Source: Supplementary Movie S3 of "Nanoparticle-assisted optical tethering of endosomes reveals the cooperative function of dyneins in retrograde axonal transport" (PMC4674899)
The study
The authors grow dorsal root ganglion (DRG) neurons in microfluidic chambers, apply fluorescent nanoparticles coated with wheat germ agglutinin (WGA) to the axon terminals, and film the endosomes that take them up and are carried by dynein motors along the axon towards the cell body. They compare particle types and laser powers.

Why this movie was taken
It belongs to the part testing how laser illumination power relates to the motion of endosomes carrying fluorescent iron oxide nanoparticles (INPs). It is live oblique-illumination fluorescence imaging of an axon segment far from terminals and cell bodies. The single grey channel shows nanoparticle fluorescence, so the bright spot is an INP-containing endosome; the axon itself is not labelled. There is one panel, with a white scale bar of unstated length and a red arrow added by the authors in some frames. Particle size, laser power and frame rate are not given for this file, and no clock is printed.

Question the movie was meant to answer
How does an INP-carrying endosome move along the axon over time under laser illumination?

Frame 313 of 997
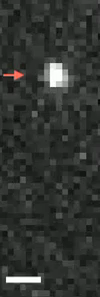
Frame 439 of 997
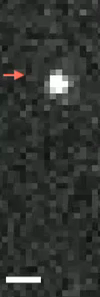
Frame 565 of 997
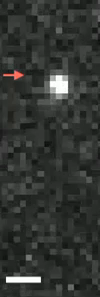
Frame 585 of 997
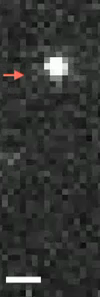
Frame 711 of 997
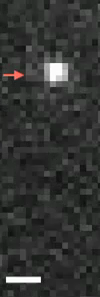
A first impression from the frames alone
Repeated slow climb and sudden snap-back: an endosome in an axon behaving like a cargo in a spring trap. Seen: about seventeen cycles in which forward motion slows to a plateau and then a third to two-thirds of a bar is lost, often in two to four frames (for example 357-361, 593-595, 905-909). The largest fall is more than twice as fast as the best early forward run. Established: trapped dynein cargoes advance, stall and fall back on detachment. Inference: a dynein team loads an internal elastic element (tether, ER or membrane link, bent microtubule, jammed organelle), releases together, recoils and rebinds, so the axon supplies its own force trap. A kinesin-driven return is possible but would have to be unusually fast and always follow a slowing. If general, climb and recoil shapes could give dynein team mechanics in neurons without an optical trap.

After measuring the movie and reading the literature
Endosome on a spring: the paper's main result
A cargo packet in a nerve fibre repeatedly creeps forward, slows and snaps back as if on a spring; this is real, and it is the main published result of the paper the movie comes from.

Retrograde endosomes in axons are pulled by dynein towards the cell body. The reader saw one that stays on a short stretch of axon and repeatedly creeps forward, slows and drops back, and proposed a hidden spring. First, what cannot be tested: no movie has motor inhibition, labelled microtubules or a fiducial known to be in the same axon, so the motor and the spring's identity are inferred.

The pixels bear the observation out. Tracking gives 19 falls above 5 px (14 to 19 depending on threshold), median 0.48 bar, against noise of about 0.75 px. The named examples are there. The 15 largest steps are all backward, the largest 2.3 times the fastest early forward step. Climbs are faster in their first half in 15 of 17 cases. Against the wording, not every fall follows a slowing, and late falls take 22-38 frames. Step size did not fall with absolute position, so this file gives no force law.

One endosome in each of S4, S5 and S6 does the same, so 3 of 5 other movies repeat it. S1 and S2 show no obvious sawtooth, but their scale may hide it. In S4 and S6 a second spot barely moves while the endosome jumps, against stage movement. Peak recoil here averages 8 um/s over 63 ms, which alone would not exclude a fast motor; in S6 I estimate about 40 um/s, using Fig 3c for calibration. Larger falls recoil faster here, but the trend is not significant in S4.

The source paper reports exactly this. Title and abstract describe an elastic tether that makes endosomes stall and recoil, and the text cites Movie S3 for it. Fig 1d is this endosome: turning points agree with my track, r = 0.9997. Fig 2b is the spring model, Figs 3 and S3 fit exponential recoil, and Figs 4 and 5 use recoil speed and stall time to count dyneins, the reader's proposed application. The reader's reading needs adjusting on the trap's origin: the authors attribute it to light-generated reactive oxygen species, because jumps rise with laser power and particle size and fall with silica coating. Rare QD and DiI jumps show no power dependence. The tether is unidentified by the authors' own account.

Possible ageing of the cycle appears in 1 of 2 endosomes and is not pressed. Verdict: real, sensibly interpreted, and the central published result; nothing new remains.

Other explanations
(1) Kinesin-driven return. Deciding test (kinesin inhibition) cannot be run. In this movie alone the peak is 8 um/s over 63 ms, only moderately above motor speeds, so rejection leans on S6 and the paper's fast imaging. Kinesin may contribute to slow tails; the paper reports anterograde reversals after some jumps. About 0.05 as main cause. (2) Stage, axon or focus jump. No fiducial in this movie. In S4 a second spot (slow drift of about 27 px, a few tracking glitches up to 14 px) moves +0.5 +/- 1.0 px during 26 jump intervals; in S6 -0.6 px on average in 8 intervals, a small same-direction shift about 1 SD. Whether those spots lie in the same axon is not known. About 0.02. (3) Tracking or splice artefact: no repeated frames, falls visible by eye, trace equals the authors'. Below 0.01. (4) Stretching of the endosome: authors find under 4% contribution on average in 31 DiI jumps.

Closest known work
PMC4674899 (source, opened): same endosome, observation, explanation and application; nothing is left as new. PMC4976208 (opened, passages): lipid droplets in an external optical trap stall, detach and return to trap centre; differs in external spring and COS1 cells. PMC3431353 (opened, passages): melanosome model with soft motor-cargo linkers (~0.01 pN/nm); no snap-back sawtooth in passages read. The source cites rare earlier jumps of melanosomes, QD-EGF and QD-NGF endosomes (refs 59, 60, 27); not found in searches (27-29, 31), so not opened. PMC13507173 and PMC5954897 seen in search listings only: dynein or motor forces on phagosomes (22, 32).

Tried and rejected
Step size against absolute position as a direct force law: null. Ageing of the cycle: 1 of 2 endosomes. First tracking of S5 failed by hopping between objects; a continuity-limited tracker then gave 14 falls. Exponential recoil was not fitted: decoded frames are 63 ms apart and recoils average about 150 ms. One script failed on a syntax error.

